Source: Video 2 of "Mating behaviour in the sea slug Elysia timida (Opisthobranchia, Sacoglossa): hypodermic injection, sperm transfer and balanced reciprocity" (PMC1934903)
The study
The authors collected this small (< 2 cm) simultaneous hermaphrodite at Banyuls sur Mer, France, paired size-matched individuals in a 100 ml glass bowl, watched them continuously through a stereo-microscope until they separated, and recorded the occurrence and duration of each behaviour.

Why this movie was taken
It is part of the basic description of mating and shows one part of the sequence in close-up. The animals are untreated, with no stain or fluorescent marker. Colours are natural: opaque white body, green from chloroplasts kept from the food alga, and red spots in a pattern that differs between individuals. The penis, on the right side of the head beneath the right eye, is transparent and elongated during mating; the female aperture is at the frontal base of the right parapodium. Single view, apparently of a video screen; first and last frames differ in magnification. No clock or scale bar; real time and any cuts between shots are unknown.

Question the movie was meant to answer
What does each slug do with its penis, where on the partner's body, does anything visible pass, and do the two partners act alike?

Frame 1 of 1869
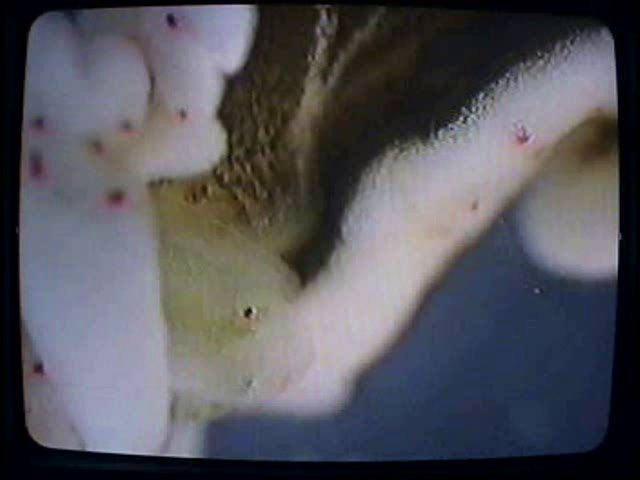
Two *Elysia timida* are probably in contact here, each a simultaneous hermaphrodite able to give and receive sperm in the same encounter. The penis everts beneath the right eye, while the female aperture lies at the front base of the right parapodium, so head-to-flank contact can bring donor and recipient organs together. In other sacoglossans, sperm may enter through the female opening or be injected through the body wall. The movie can test which route each slug uses, whether anything visible passes and whether the partners reciprocate.

At this moment the tissue is exposed at close range, but I cannot identify a transfer. A patch of thinly pigmented, greenish skin lies where dorsal vessels converge, so it is more likely the neck and renopericardial hump than a face; the dark dot in it has a reddish rim and is probably one of the slug's red pigment spots, not an eye. The dark, granular surface beside it is probably the inner face of an opened parapodium, where digestive-gland branches hold the retained chloroplasts. White, red-spotted folds border it on both sides, probably parapodial margin and part of the partner, although which fold belongs to which slug is unclear. No penis can be made out with confidence. Being transparent, it could be hidden against the pale skin, so neither insertion nor its absence can be concluded yet.

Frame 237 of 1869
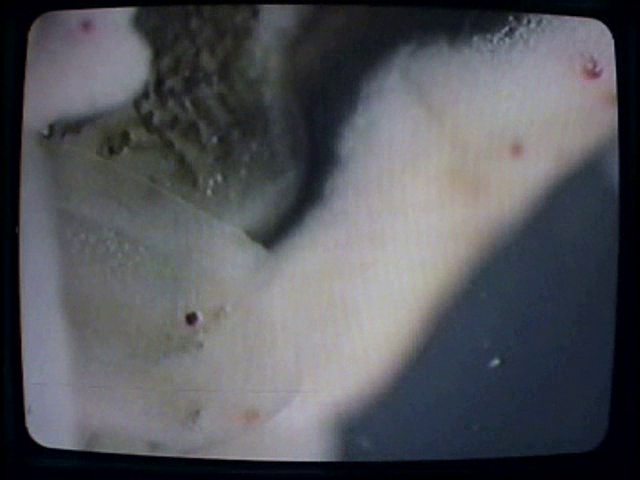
The slugs hold an almost fixed posture over this interval. The apparent growth of neck and folds comes from the camera zooming in early on; once it settles, the pigment spot, the neighbouring white fold and the dark granular tissue keep nearly the same relations. Neither animal visibly strikes, withdraws or crawls. Such stillness would suit sustained contact between partners, but resting side by side would look the same.

The closer view shows translucent neck skin between the pigment spot and the dark tissue, with a fine, straight bright line crossing it toward the inner base of the white fold. The line is very thin and stays fixed on the skin, so it is more likely a taut crease or the border of an organ beneath the skin than the shaft of a penis; no tip or puncture is seen. Fine pale granules beside it do not visibly stream, so they are more likely skin glands or tissue texture than moving ejaculate. A faint crease appears on the white fold, perhaps from slight muscle contraction, though sharper focus could also reveal it.

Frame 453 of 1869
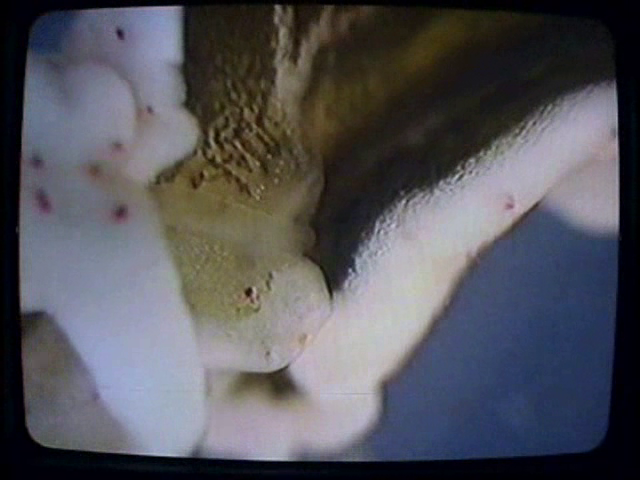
The neck of the exposed slug and the white fold beside it shift out of their fixed posture, probably through contraction of body-wall muscle working against the fluid-filled body cavity. The translucent skin behind the pigment spot first draws away from the fold as a blunt, rounded end. A notch then opens, and the skin bearing the spot swells into a rounded lobe with a free margin. The fold's inner bend also straightens, exposing more of the dark parapodial interior; most of the apparent shrinkage is the camera zooming out.

The fine straight line stays in place across the neck while the margin retracts from its end, so it belongs to the skin or to an organ border beneath it and is not the edge of a withdrawing penis. The short bumps are likewise continuous with the neck, as expected of a body wall slackening after being stretched or pressed. No slender shaft, puncture or moving ejaculate is visible. The wider view adds another white, red-spotted lobe across the neck, but which slug owns it remains unclear, so reciprocity cannot be judged.

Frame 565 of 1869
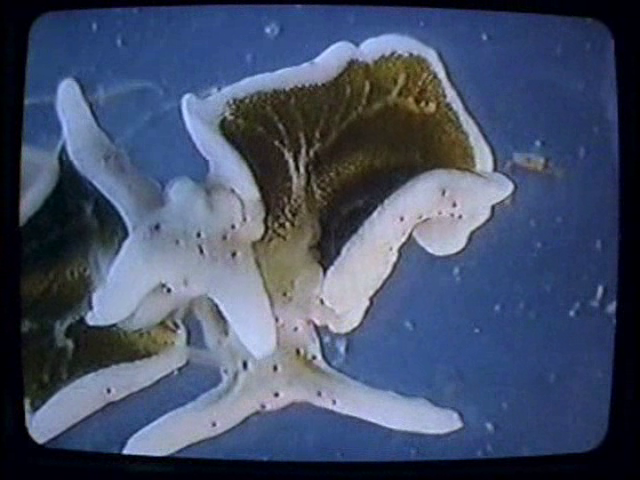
The two slugs now look like a mating pair lying head to flank. Once the camera has zoomed out and settled, the lower slug shifts its head away from its partner's flank, probably by body-wall contraction, and a gap opens between them. A thin translucent strand stays across it, running from near the lower slug's right eye region to the front base of the partner's right parapodium. Origin, target and transparency all suit an everted penis reaching the female aperture, though the tip is not resolved, so insertion remains unproven. A second pale column beneath the partner's head could be its own penis, or just a skin fold; reciprocity stays open. No ejaculate is visible.

The wider view fixes the anatomy. The exposed greenish patch is the neck and renopericardial region of the lower slug, where dorsal vessels converge, and the white fold across it is the partner's head with a rhinophore. A row of red spots crosses that head between the rhinophores, and the blunt white lobes ahead of the spots are probably its snout, pressed against the front of the lower slug's right parapodium. Each head therefore lies near the other's female aperture.

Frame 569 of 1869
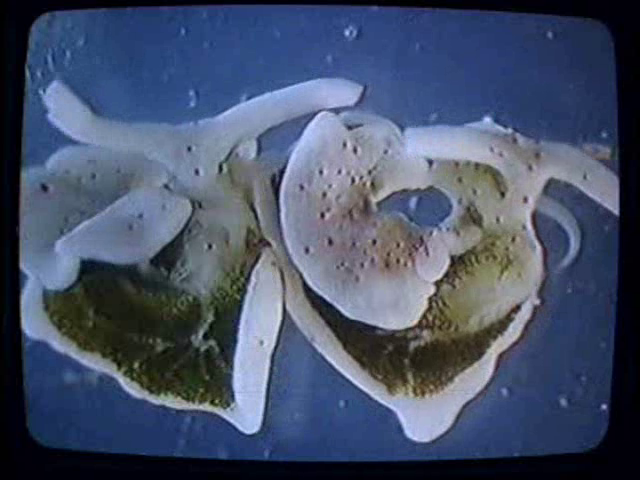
The footage cuts to a new shot here, so the change of posture is not a movement the slugs made, and the strand that seemed to bridge the pair can't be followed to an outcome. Whether these are the same two animals, earlier or later, is unknown.

The slugs now lie side by side, heads pointing the same way, with parapodia partly open over the chloroplast-filled digestive tissue. A slender, translucent, curved process projects into open water from the neck of one slug, on what should be its right side if we view its back. Position and transparency suit an everted penis. If so, it is free and faces away from the partner, as might happen while searching or after withdrawal, though a body-wall fold or foot edge remains possible. The neighbour bears only a small pale bulb beneath its right rhinophore, perhaps a penis base. Insertion, ejaculate and reciprocity can't be shown here; close contact alone doesn't establish mating.

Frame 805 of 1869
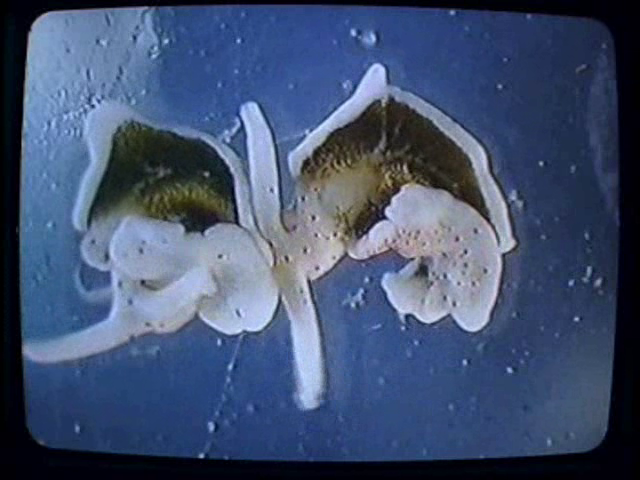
Both slugs turn steadily to their own left, probably by bending the body and gliding on the foot. The camera zooms out early in the shot, but debris on the dish then stays fixed while the turning continues, so the rotation is the animals' own: the first slug swings round from head-up to facing nearly the opposite way, while its partner turns somewhat less. Turning together like this probably belongs to positioning, with each animal seeking its partner's right side.

Early in the turn, a thin, curved, translucent process that tapers from a broader base stands out beneath the right rhinophore of each slug. Both slugs now appear to have an everted penis, so male readiness looks mutual. The first slug's process stays on its right side as its head swings round, which supports a body appendage. Its partner's cannot be followed to the end.

The partner's head now lies against the first slug's left flank, opposite the female aperture, so contact here is not standard insertion. No puncture or ejaculate is visible, and reciprocal transfer remains unshown.

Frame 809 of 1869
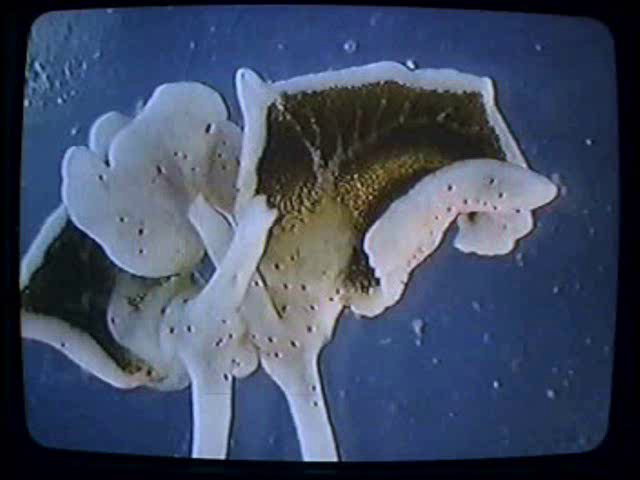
The footage cuts again here, so the slugs' new arrangement isn't the end of the turning I described, and how they reached it, or whether they are the same pair, is unknown. Within the new shot they barely move.

The two heads now touch and partly overlap, with one slug's rhinophore lying across its partner's. In the sea hare *Aplysia* rhinophores are chemosensory [PMC1526719], so this contact probably lets each animal sense the other and adjust its position. Both slugs have a parapodium spread, exposing the chloroplast-filled tissue. The crossing rhinophore ends near the front base of what should be its partner's right parapodium, close to the female aperture. It is thick, opaque and rooted on the head, so it should not be mistaken for a penis.

A fine line crosses the partner's neck. It continues the border of the partner's own rhinophore where that emerges from beneath the crossing one, so it is probably the rhinophore's margin and not the edge of a transparent penis. Neither insertion nor ejaculate can be seen.

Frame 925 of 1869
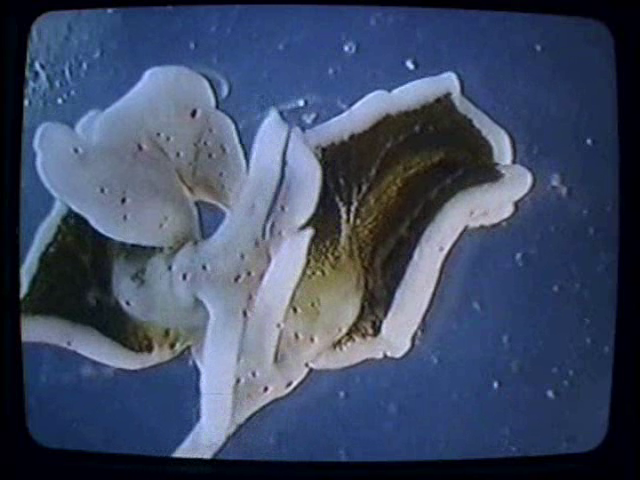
The slugs are tightening their contact, bringing each one's right side toward the other's. The slug on top quickly slides its head across its partner's neck, then both make slower adjustments, probably by bending the neck and shifting on the foot. The crossed rhinophores separate: the upper slug's left one comes to lie along its partner's right parapodium, while the partner's right one rests over its own back. The front of that parapodium also turns inward, narrowing the view of the chloroplast-filled tissue, perhaps because the neighbour's head presses against it.

This puts each head near the front base of the other's right parapodium, where the female aperture lies. The arrangement would allow reciprocal sperm transfer, but the overlapping heads hide both penis bases, so no insertion, puncture or ejaculate can be confirmed.

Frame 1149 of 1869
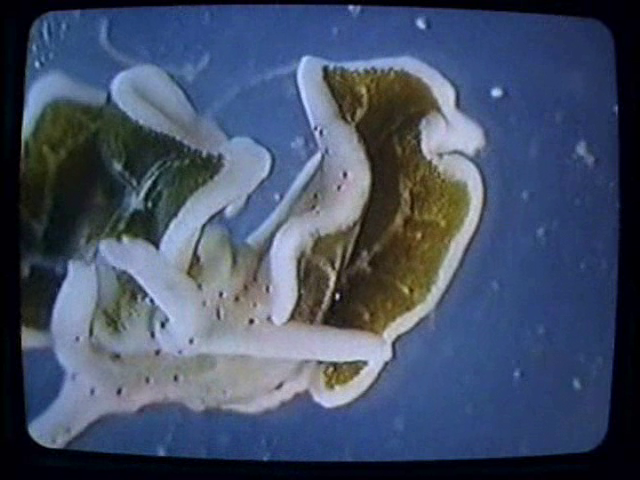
The pair shifts from tightening contact to realigning around it. The upper slug's left rhinophore first sweeps from its partner's right parapodium to lie across the partner's neck. Its left parapodium, which had covered its back with the spotted outer face up, then opens rather quickly, exposing digestive-gland tissue and branching dorsal vessels. The partner swings its body round and spreads its parapodia wider, though the front of its right one curls inward. Fluid pressure and parapodial muscle probably drive this, perhaps clearing the folds from the female apertures.

The largest move comes last. The upper slug swings its head to its own left: the left rhinophore flips back over its own side, the right one comes forward across the partner's neck, and between them, ahead of a row of red spots, a blunt translucent lobe with a central cleft turns toward the front base of the partner's right parapodium. Its place marks it as the snout, which is two-lobed in the related genus *Plakobranchus* [PMC4926700]; it should not be taken for a penis base. The partner's head comes out beneath, its rhinophores beside the upper slug's neck.

The crossed heads would suit mutual access, but no shaft entering tissue or moving ejaculate is visible, so reciprocal transfer remains unproven.

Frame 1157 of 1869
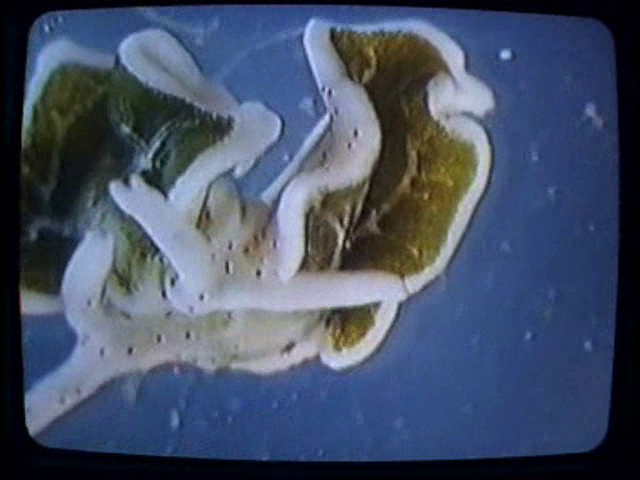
The slugs keep their head-to-neck contact and make only a small, quick adjustment at the head. Most of the apparent movement is the view shifting over the dish, since loose debris travels with the animals.

Against that shared shift, the head lying across its partner's neck changes slightly. One rhinophore becomes more upright over the neighbouring tissue, and the other, which sloped across the front of the open parapodium, levels out and exposes more of the lobe beneath. Their bases hardly move, so this is probably local muscle bending of the rhinophores or a slight tilt of the head, perhaps continued touch or chemical sampling of the partner. The spread parapodia keep their shape, so the unfurling I described has paused.

The cleft snout between these two rhinophores stays turned toward the base of the partner's right parapodium and does not extend. No penis or ejaculate is visible, and reciprocity remains unshown.

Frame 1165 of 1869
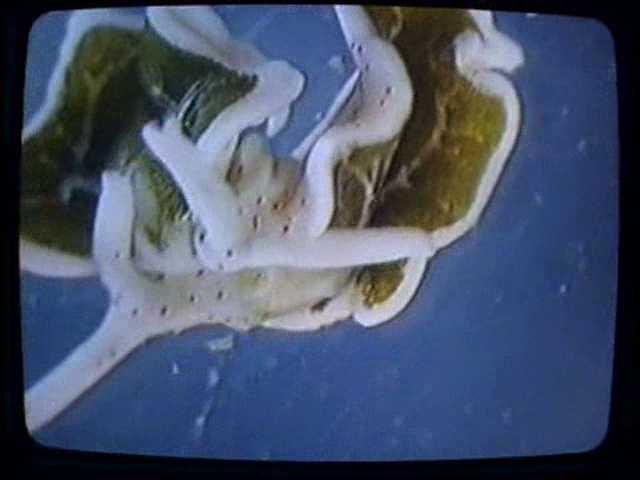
The slugs keep their head-to-neck contact, and the one clear action is a rhinophore straightening on the lower slug. As the dish view shifts, the curved lobe standing beside its partner's greenish tissue quickly becomes upright and uncovers more of that tissue, then largely holds the pose. It shares a head base with the long rhinophore trailing away, so it is probably the second of that pair. Muscle acting on internal fluid could straighten it, perhaps for renewed touch or chemical sampling of the partner.

This makes ownership clear: the other pair of rhinophores, with the cleft snout between them, belongs to the upper slug, and the two heads lie crossed and facing different ways. A small pale flap beneath a curled parapodial front also hangs freer in the gap. It is opaque and next to the margin, which suits a parapodial fold better than a transparent penis. The snout stays put, with red spots in a row behind it. No insertion or ejaculate is visible from either partner.

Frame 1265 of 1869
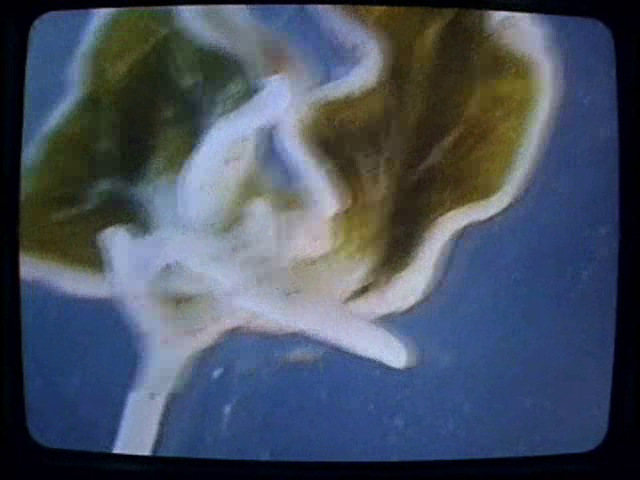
The slugs keep their heads together while one rolls or tilts across the other's neck and their parapodia rearrange around the contact. The crossed rhinophores move as a unit: one swings from level to sloping past the partner's neck, quickly at first and then more slowly, while the other foreshortens toward the viewer. That shared motion suits the whole head turning more than the rhinophores bending separately.

The curled parapodial front arches up and turns its spotted outer face into view until its margin meets the partner's, framing a gap. The partner's front fold shifts too, uncovering granular digestive tissue, dorsal vessels and a pinkish lobe lying on that tissue. The lobe carries red spots and is continuous with the fold, so it is probably the front of the partner's right parapodium and not a transparent penis. The cleft snout of the turning head stays in the gap beside it without extending, which keeps that head close to the partner's female aperture.

No insertion or ejaculate is visible, and late loss of focus hides fine structures.

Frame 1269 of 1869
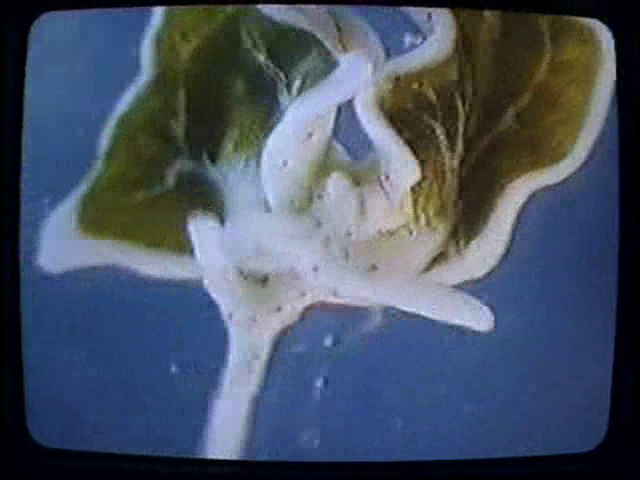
The slugs hold their interlocked posture through this very short interval: heads, rhinophores and parapodia keep nearly the same relations while the whole view shifts and comes back into focus. No stroke or withdrawal can be recognised.

The restored focus tells us more about anatomy. Branching dorsal vessels now stand out on the green parapodia of both animals. The short upright rhinophore and the long trailing one join at a single spotted head, which runs beneath the crossing neck, whereas the sloping rhinophore continues from the other slug's head. The heads are therefore crossed over each other, an arrangement compatible with mutual access to the female apertures.

The mound in the gap lies just ahead of the crossing head's row of red spots, so it is that slug's snout, blunt and opaque, and not a transparent penis. Even in focus, no shaft, puncture or ejaculate is visible, though the overlapping heads could still hide a penis.

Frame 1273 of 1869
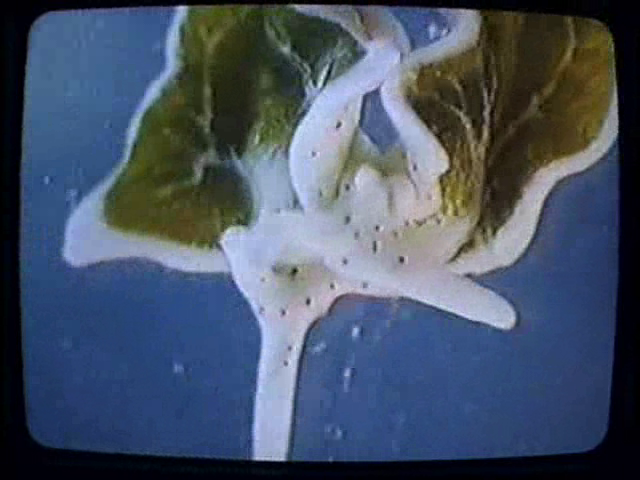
The slugs keep their crossed-head contact, and the only likely action is a small sensory adjustment: the upright rhinophore beside the partner's parapodium looks shorter and more pointed, while the long one from the same head hangs straighter. Quick muscle bending or a slight head tilt could do this, perhaps as the slug keeps touching its partner, although image smearing in the earlier view may exaggerate the change. The parapodia stay spread, with their dorsal vessels in the same relations once the shared shift of view is allowed for.

Sharper detail shows the red spots of the upper slug's forehead, one of them elongated, just behind its snout. The same constellation crossed the forehead of the slug lying uppermst in the opening shot, so this is very probably the same animal in a repeated posture. A dark spot in a greenish, thinly pigmented patch near the lower slug's rhinophore bases may be an eye. No penis or ejaculate is visible, so whether either slug is transferring sperm beneath the overlapping heads remains unknown.

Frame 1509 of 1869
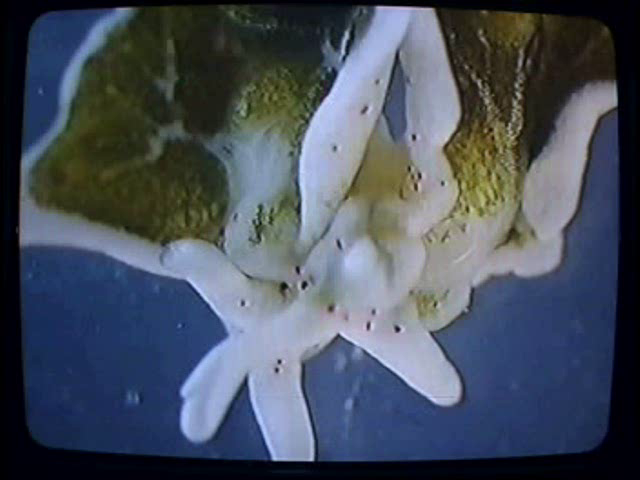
One slug settles its head deeper across its partner's neck, and the pair then holds a nearly still, interlocked pose, as would suit sustained mating. A rhinophore that had arched over the contact swings down and back, uncovering its owner's neck, where digestive-gland branches show through the skin, and comes to rest as a grooved lobe beside the trailing one. All four rhinophores are now visible, two for each crossed head. Once the camera is steady, the forward rhinophore shortens gradually, by about a quarter of its visible length, probably through muscle contraction, although some tilting could add to this. The parapodial folds stay close together.

The central mound lies between the forward and grooved rhinophores and just ahead of their owner's red-spotted forehead, so it is this slug's snout, pressed toward the front base of its partner's right parapodium. That would place the penis, which everts beneath the right eye, over or under the partner's neck, out of sight. The snout barely changes. No shaft entering an aperture or moving ejaculate is visible, so reciprocal transfer remains plausible but unshown.

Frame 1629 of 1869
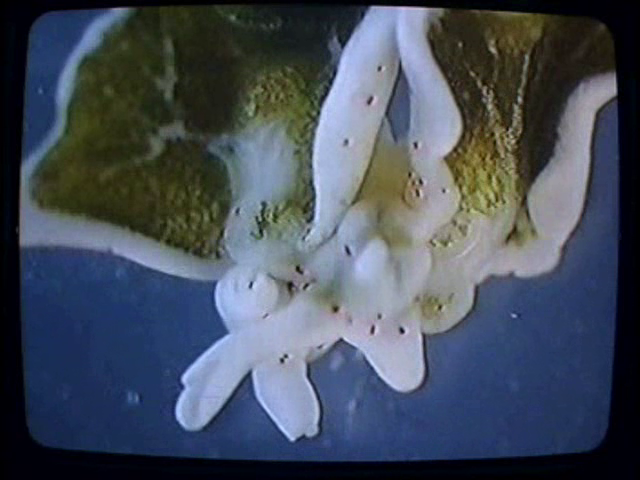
Both slugs draw in their rhinophores while their bodies stay interlocked. The one beside the spread parapodium changes most quickly, going from a long lobe to a rounded knob, and red spots later appear on its face. It has probably bent its tip toward the viewer as well as contracting. The forward rhinophore continues the shortening it had already begun, losing about 30% of its length in this interval, and the trailing one draws back to a small notched tip; both grow blunter, as expected if longitudinal muscle shortens a fluid-filled organ. The grooved one hardly changes. Each head has only two rhinophores, so shortening in three must involve both animals.

Over the same interval the thin skin on the lower slug's neck gathers into more and more concentric creases around its digestive-gland branches, so body wall as well as rhinophores seems to be contracting. The slugs may be reducing sensory sampling once positioned, or responding to touch or to events at the hidden genital contact; the movie can't separate these. The upper slug's snout keeps its shape, and no penis shaft, puncture or ejaculate is visible, so this shared response doesn't demonstrate reciprocal sperm transfer.

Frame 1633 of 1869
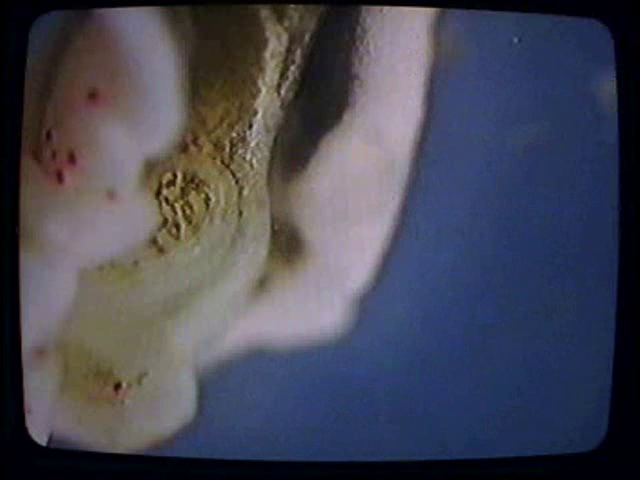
The pair is probably still in the same interlocked pose, but the footage jumps to a much closer view, so nothing here is a movement the slugs made. The match is anatomical: the cluster of red spots on one fold, the creased, ring-like patch at the lower slug's neck, and the small spotted lobe below it keep the relations they had before, so time lost at the jump may be short.

Magnification brings out this slug's internal plumbing. Beneath thin, weakly pigmented skin, looped tubules lie inside curved translucent folds; these are probably digestive-gland branches, though hidden reproductive ducts are possible. A pale, granular dorsal vessel rises from beside them, placing them near the renopericardial region. The arcs follow the skin around the tubules and are the creases that had just gathered on this neck, so they are contracted body wall and not a transparent penis.

The upper slug's snout and most of the head contact now lie outside the view, and no puncture, penis tip or moving ejaculate is visible, so transfer remains unshown.

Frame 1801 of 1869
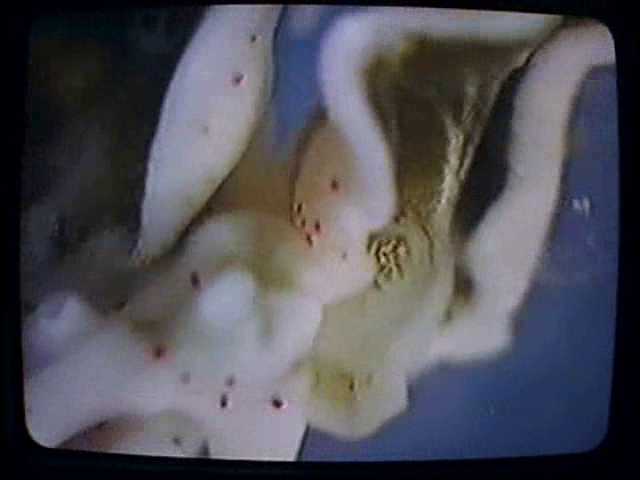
The pair stays locked together almost without moving, as would suit sustained genital contact, although the movie cannot show what the hidden organs are doing. While the close view is steady, the red-spotted fold, looped tubules and arcs in the skin keep the same relations. No bulge or wave travels along the tubules, so they give no sign of pumped ejaculate.

A wispy, translucent clump crosses the outer parapodium and then lies in open water beside it. It is not seen leaving either slug's genital region, so it is more likely mucus or suspended debris than lost ejaculate.

As the camera pans and pulls back without a visible cut, the crossed heads return, supporting my guess that the close-up showed the same pair. The upper slug's blunt snout still sits ahead of its row of red spots, against the spotted front fold of its partner's right parapodium. No shaft or insertion can be resolved, so reciprocal sperm transfer stays unshown.

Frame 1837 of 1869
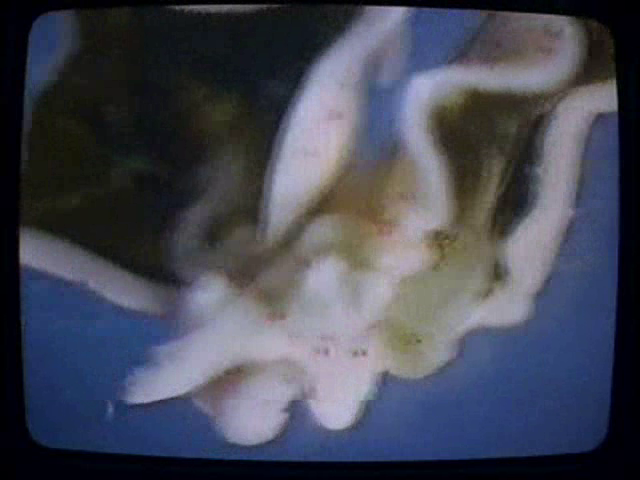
The mating pair holds its interlocked pose with no visible withdrawal, stroke or parapodial movement, as would suit sustained genital contact. The slugs appear to shrink only because the camera zooms out: the red-spot cluster, looped tubules and the upper slug's snout keep their relations, and the rhinophores coming back into view are still short and blunt. The drawn-in sensory posture has therefore probably outlasted the close-up.

The wider view adds the upper slug's anatomy. Beside the base of its spotted fold, a rounded, translucent hump carries dark, branched markings, much like the tubule-bearing patch on its partner. Finding such a patch where each neck meets the parapodia favours ordinary renopericardial or digestive-gland structure over something swollen for sperm transfer.

The bodies spread apart from the joined heads, so contact is confined to the front ends, where the genital openings lie. The overlap still hides any penis, and blur at the end removes fine detail, leaving insertion and reciprocity unshown.

